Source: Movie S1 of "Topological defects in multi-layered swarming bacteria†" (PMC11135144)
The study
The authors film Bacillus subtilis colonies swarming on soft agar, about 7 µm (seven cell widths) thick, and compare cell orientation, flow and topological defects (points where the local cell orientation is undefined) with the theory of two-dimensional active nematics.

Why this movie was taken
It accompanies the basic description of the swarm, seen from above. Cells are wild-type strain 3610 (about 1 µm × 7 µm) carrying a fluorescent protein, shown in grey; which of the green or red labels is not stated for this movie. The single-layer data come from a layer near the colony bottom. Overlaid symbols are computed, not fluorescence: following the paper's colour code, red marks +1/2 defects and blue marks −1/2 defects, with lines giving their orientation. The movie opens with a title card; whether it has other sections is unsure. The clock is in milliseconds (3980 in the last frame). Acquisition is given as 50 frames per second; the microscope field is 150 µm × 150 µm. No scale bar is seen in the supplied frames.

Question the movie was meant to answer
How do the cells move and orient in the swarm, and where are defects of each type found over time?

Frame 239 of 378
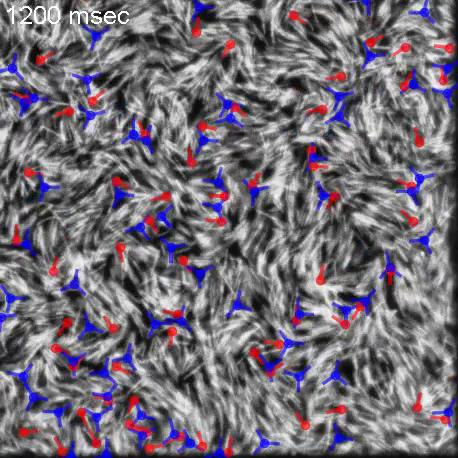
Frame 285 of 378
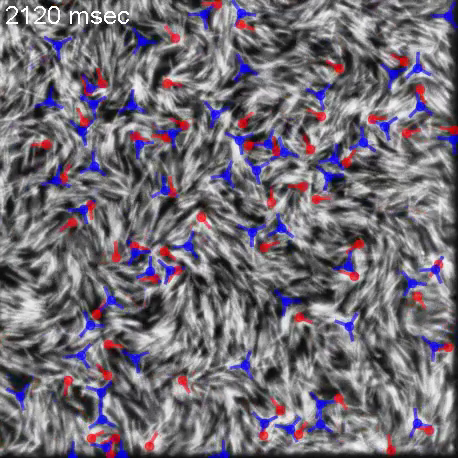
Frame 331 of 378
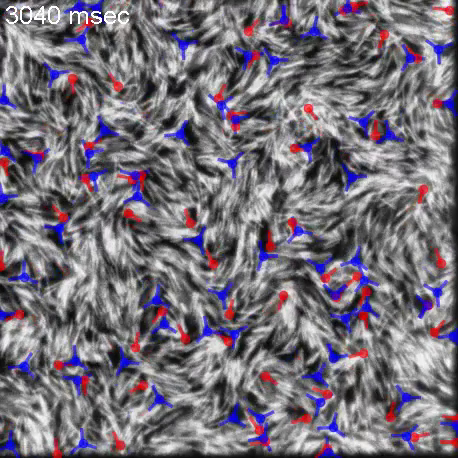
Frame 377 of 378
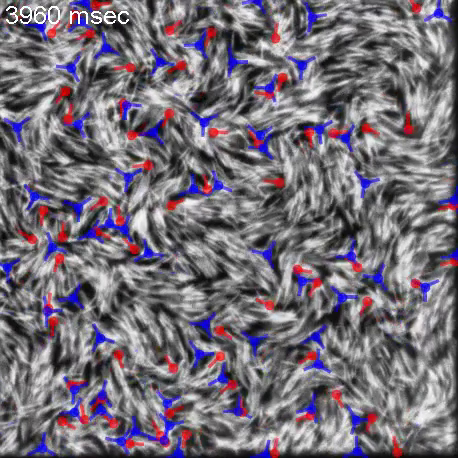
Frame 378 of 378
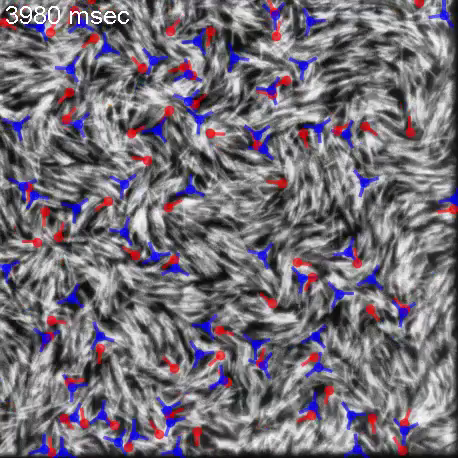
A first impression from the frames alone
One +1/2 defect appears to run straight, head first, for about 0.6 s, possibly surviving a reported annihilation. A +1/2 with nearly constant head direction lies on one straight line in the marked frames at 3340, 3560, 3760 and 3960-3980 ms. It advances roughly 7-9 µm between successive sampled views, about 25 µm in all (150 µm field assumed). That is about 40 µm/s, roughly twice the average +1/2 drift (19 µm/s) and well above the mean cell flow (15 µm/s). It would also outlast the local alignment memory (under 0.2 s) about threefold. The notes report a head-first +1/2 closing on a −1/2 within this band and both vanishing by 3900 ms. If that is the same defect, a +1/2 with the same heading farther along the line at 3960 ms means it was lost and re-detected, or replaced by a new one, and did not simply annihilate. Inference: some +1/2 defects may be persistent travelling structures, while most are short-lived. The sampled views do not prove identity.

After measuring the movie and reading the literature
One defect runs steadily, much as the paper reports
A comet-shaped flaw in the cell alignment of a bacterial swarm travels nearly straight for at least 0.8 seconds; it is one defect and was not the one that annihilated, and its distance and speed fit the paper's own statistics although it is straighter than almost all other long runs.

Two limits first. There is no other movie, so repetition cannot be tested, and the cause of the run was not tested.

The first reader saw a +1/2 defect on one line in a few stills and could not say whether it was one defect. It very probably is. A marker is present in 41 of 41 frames from 338 to 378, moving 31 µm at about 39 µm/s, with no other +1/2 within 35 px while the usual step is 3 px. Masked cell texture gives the same winding in 76-88% of frames, against 8% at random points. The weak places are a one-frame extra pair at frame 345 and a jump at 358-359. Motion is about 30° off the head axis.

The annihilation puzzle goes away. The -1/2 ahead came to about 9 µm, but another +1/2 lay only about 3 µm from it; that close pair flickered and vanished at frame 374, while the tracked defect is drawn before and after.

Is it special? In distance, no: 18-25% of other 0.64 s windows go as far and 26-32% as far forward, and the paper reports near-ballistic motion at 0.3-1 s with about 23 µm rms at this lag by my reading of Fig. 4A. In straightness, yes: only 3-11% of windows are as straight, and 0-1 window per linking setting is both as far and as straight. That comparison is after the fact and from few tracks (10-55), so it shows an extreme example and not a class. Most tracks are indeed short (median 0.10-0.18 s, linking-dependent), as the reader guessed, but the idea that aligned bands guide long runs came out the other way: farther-going tracks sit in less ordered surroundings (rho -0.26 to -0.50).

One by-product: 178 of 253 tracks outrun the cell flow at their own core, 23.6 against 11.4 µm/s on average, and this survives taking the heading from earlier frames and removing linking. My own detector in unmarked frames agrees except at one-frame lag with fine smoothing, where defect and flow are equal. The paper states 10 µm/s, matching core flow, and does not discuss its faster MSD. The theory I opened has the defect riding its flow, neglecting elasticity. Detector hops, survivor bias and PIV smoothing remain untested, so I leave this as a lead.

Scale assumes the stated 150 µm field, supported by PIV speed but at odds with the 10 µm bars in the movie and figures.

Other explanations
1. Different +1/2 defects occupying the line in turn (about 5%): no other head within 35 px in 41 frames, but a momentary relay through the extra pair at frame 345 cannot be excluded.
2. Annihilated and replaced near 3900 ms (about 2%): would need a 28 px jump with a heading change in one frame, while our defect is drawn before and after.
3. A distinct class of persistent defects guided by aligned bands (about 4%): tested, and it came out opposite. Tracks that go farther forward sit in less ordered surroundings (Spearman rho -0.26 to -0.50 across eight settings, p < 0.05 in about five to six), and tracks of 0.6 s or more have order 0.29 against 0.32-0.34 for short ones, p 0.003 to 0.52. The box includes the defect itself, so order is a rough measure. For a class: the exceptional straightness.
4. Overlay artefact (about 1%): independent winding number agrees in most frames.

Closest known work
PMC11135144 (source; opened): same system, ensemble near-ballistic +1/2 motion over the same times and distances. Left as new: only the identity of this run and that it was not the annihilated defect.
PMC8791053 (opened in passages): theory that a +1/2 rides with the flow it generates; isolated defect, elastic stress neglected.
PMC6533293 (opened in passages): trajectories of motile +1/2 and stationary -1/2 defects in a growing chaining B. subtilis biofilm.
Not opened, seen as search results: PMC11754464 (Myxococcus, velocity at defects), PMC9929493 (self-propulsion theory). Li et al. on Serratia swarms, cited by the source, was not found by search.

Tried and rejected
First submission ranked the target against each track's best window (12 of 34 as far forward, 2 of 34 as straight); replaced by all windows and four linking settings, which shows the straightness as more unusual than I first said. TV-L1 flow read low in marked frames; replaced by masked correlation PIV, checked on a known shift (-2.4, 1.3 px recovered as -2.36, 1.21). First linking script crashed. Winding number at all markers gave only 41% +1/2, so the independent check is weak for crowded defects. Track lifetimes depend on linking: median 0.10-0.18 s, 1.7-10% last 0.6 s or more.

